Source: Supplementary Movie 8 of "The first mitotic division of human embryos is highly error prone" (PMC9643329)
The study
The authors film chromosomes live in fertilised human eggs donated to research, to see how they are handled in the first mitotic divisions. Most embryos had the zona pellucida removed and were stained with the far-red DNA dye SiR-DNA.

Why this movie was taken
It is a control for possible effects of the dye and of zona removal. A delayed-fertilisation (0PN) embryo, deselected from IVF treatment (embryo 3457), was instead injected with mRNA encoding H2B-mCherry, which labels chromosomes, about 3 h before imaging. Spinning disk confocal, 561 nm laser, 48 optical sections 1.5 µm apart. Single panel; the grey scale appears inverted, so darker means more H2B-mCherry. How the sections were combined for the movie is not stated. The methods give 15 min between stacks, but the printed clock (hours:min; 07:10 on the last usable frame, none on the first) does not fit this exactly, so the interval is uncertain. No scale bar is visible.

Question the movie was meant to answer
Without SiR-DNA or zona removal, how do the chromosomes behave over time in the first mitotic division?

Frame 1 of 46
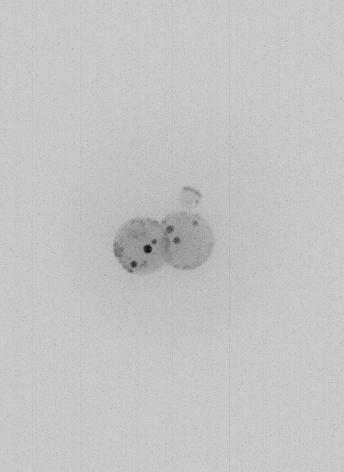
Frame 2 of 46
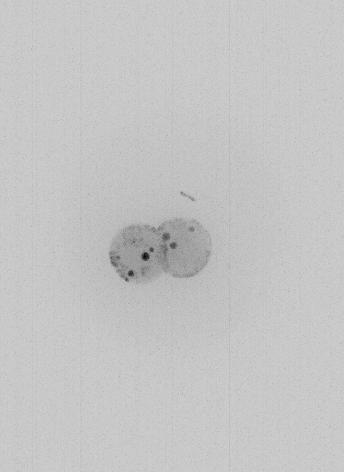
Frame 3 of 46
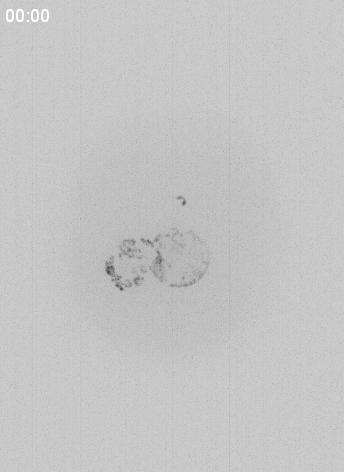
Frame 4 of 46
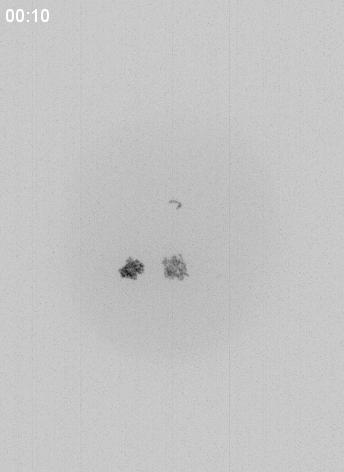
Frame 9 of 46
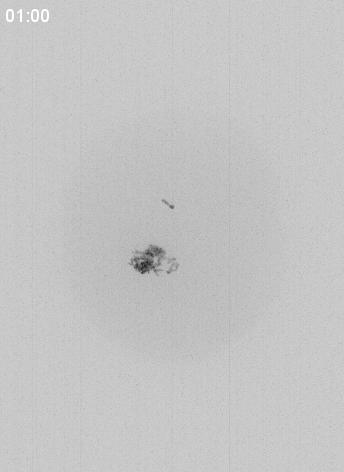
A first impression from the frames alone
A chromosome apparently held in its own tiny nucleus is released before the pronuclei open and later joins the metaphase plate. Seen: in frame 1 a small rounded body has nucleus-like diffuse H2B-mCherry, a rod on its rim and perhaps a faint extra spot. In frame 2 the diffuse label is gone and the rod remains, while both pronuclei stay filled until frame 3. The rod later folds into a V and merges with the plate at 03:20-03:30. Established: mRNA injected into the zygote should not normally label polar bodies, which favours a body inside the zygote's cytoplasm; small nuclei often have fragile envelopes in other cells. Inference: a chromosome excluded at meiosis or pronuclear assembly was returned to the main spindle, a micronucleus 'rescue' within one mitosis. It may be under-replicated or damaged and so a candidate for the later laggards, but it cannot be traced after joining.

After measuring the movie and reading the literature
A stray chromosome leaves its mini-nucleus, rejoins others
In one fertilised human egg (1 of 3 in which this could be checked), what looks like a single chromosome sat in its own tiny nucleus, which emptied one frame before the two main nuclei did, and the chromosome reached the others about three hours later; the authors already noted the tiny nucleus and the rejoining, but I did not find the early emptying reported.

First, what could not be tested: a projection in one colour cannot show whether the body is closed and separate from the second pronucleus, has an envelope, or how many chromosomes it holds. The case is one event in one embryo, 1 of 3 in which it could have been seen.

The first reader's observation is real. In the opening frame a round body about 11-12 um wide lies against the second pronucleus, carrying a rod on its rim. Its diffuse H2B-mCherry is about 15 grey levels above nearby cytoplasm, roughly half that of the pronucleus. One frame later that label is at background, yet the second pronucleus is unchanged (97 in both frames). The pronuclei lose theirs only in the next frame (97 to 73), so the same measurement sees opening where it plainly occurs. The rod survives the emptying, so the body did not simply leave focus.

The rod moves slowly inward from 31 to 18 um from the plate centre over three printed hours, folds into a V whose apex faces the plate, covers about 6 um in one interval and is no longer separate at 03:30. Plate intensity is too unsteady to confirm the merge by itself; tracking carries it. A leading apex is what a chromosome pulled by its centromere looks like (established knowledge), and the rod holds about 4-5% of projected signal, so one chromosome is the simplest reading.

The best explanation is a micropronucleus whose barrier failed, or was dismantled, at least slightly before the main pronuclei, followed by late congression. Joining the plate makes a polar body very unlikely. A lobe of the second pronucleus is not excluded, but one in open exchange should not empty while its parent stays full. Rupture cannot be separated from slightly early breakdown. The lead is between zero and 20 min by the clock, and in Movie 7 one ordinary pronucleus may also dim before its partner, so early opening may not be special to the small body. Meiotic origin, damage and a role in the laggards are untested.

Of five other movies, two show pronuclei well enough to compare, and neither contains such a body.

The main point is not new to the authors. Fig. 3c shows the body and arrows the rod; its legend calls it the last chromosome to align. Their peer-review reply says micropronuclei 'can produce chromosomes that can integrate with the main metaphase plate'. What I did not find is the order of opening; the figure skips the middle frame. Return and poor alignment of micronuclear chromosomes are documented in somatic cells. The residue is a small timing detail worth checking in the original stacks.

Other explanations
1. Polar body nucleus. Against: the rod lies well inside the cell outline (about 207-226 px across) and enters the plate. For: Fig. 3a draws injection at meiosis II, so a second polar body could carry mRNA. Probability 0.03.
2. Bleb or lobe continuous with PN2. For: contact in projection, never resolved in depth. Against: the body empties while PN2 stays at 97, so there was no free exchange then; an earlier or just-pinched connection is possible. Probability 0.08.
3. Focus artefact, the body leaving the z range. Against: its rod stays visible in every frame. Probability below 0.02.
4. Near-simultaneous opening split by frame 2. A lead of only a minute or so cannot be excluded; 'before' is seen, 'well before' is not.
5. Acentric fragment drifting in. Against: apex-leading V and rapid last approach suggest a centromere; not proven. Probability 0.1.

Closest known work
Nearest opened: PMC9643329 (source; passages, Fig. 3 and peer review). Same embryo, same micropronucleus and reintegration; what is left as new is only the order of opening, one frame ahead of the pronuclei, in one embryo.
PMC6051344 (opened, passages read): in RPE-1 cells micronucleus-derived chromatids often misalign because of poor kinetochores, and about 30% of divisions reincorporate them. Same: late alignment and return. Differs: somatic cells, micronucleus from a previous mitosis.
PMC5945782 (opened, passages read): bovine zygotes with H2B-mCherry, 14.9% multi-pronuclear, misaligned chromosomes scored as abnormal segregation. Differs: no single-chromosome pronucleus followed in the passages read.
PMC11199590 (opened, word search without a match for small pronuclei or congression): human first-mitosis spindles.
Listing only, not opened: PMC7502055 and PMC6679434 (live HeLa micronuclei; the first reports a minority reincorporated at mitosis), PMC8605325 (chromosome length and gene density set when micronuclei rupture), PMC10875028 (review of micronuclei in mammalian embryos).

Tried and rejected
Tested the frame-1 disc against flanking cytoplasm and random patches; it stands clear in frame 1 and is absent in frame 2. Looked for the same early emptying in Movies 7 and 9: none (0 of 2). Against a special property of the small body: in Movie 7 the left pronucleus is dimmer in the frame before breakdown (101, 109, then 88) while the right is 98, 93, 98, so ordinary pronuclei may also open slightly out of step; chromosomes lie within those discs, so this is only a hint. Tried to confirm the merge by plate intensity: change smaller than the wander. Tried to count chromosomes from signal share; overlap prevents it. Link to later laggards dropped: the chromosome cannot be followed inside the plate. Frame 46 excluded as out of sequence.

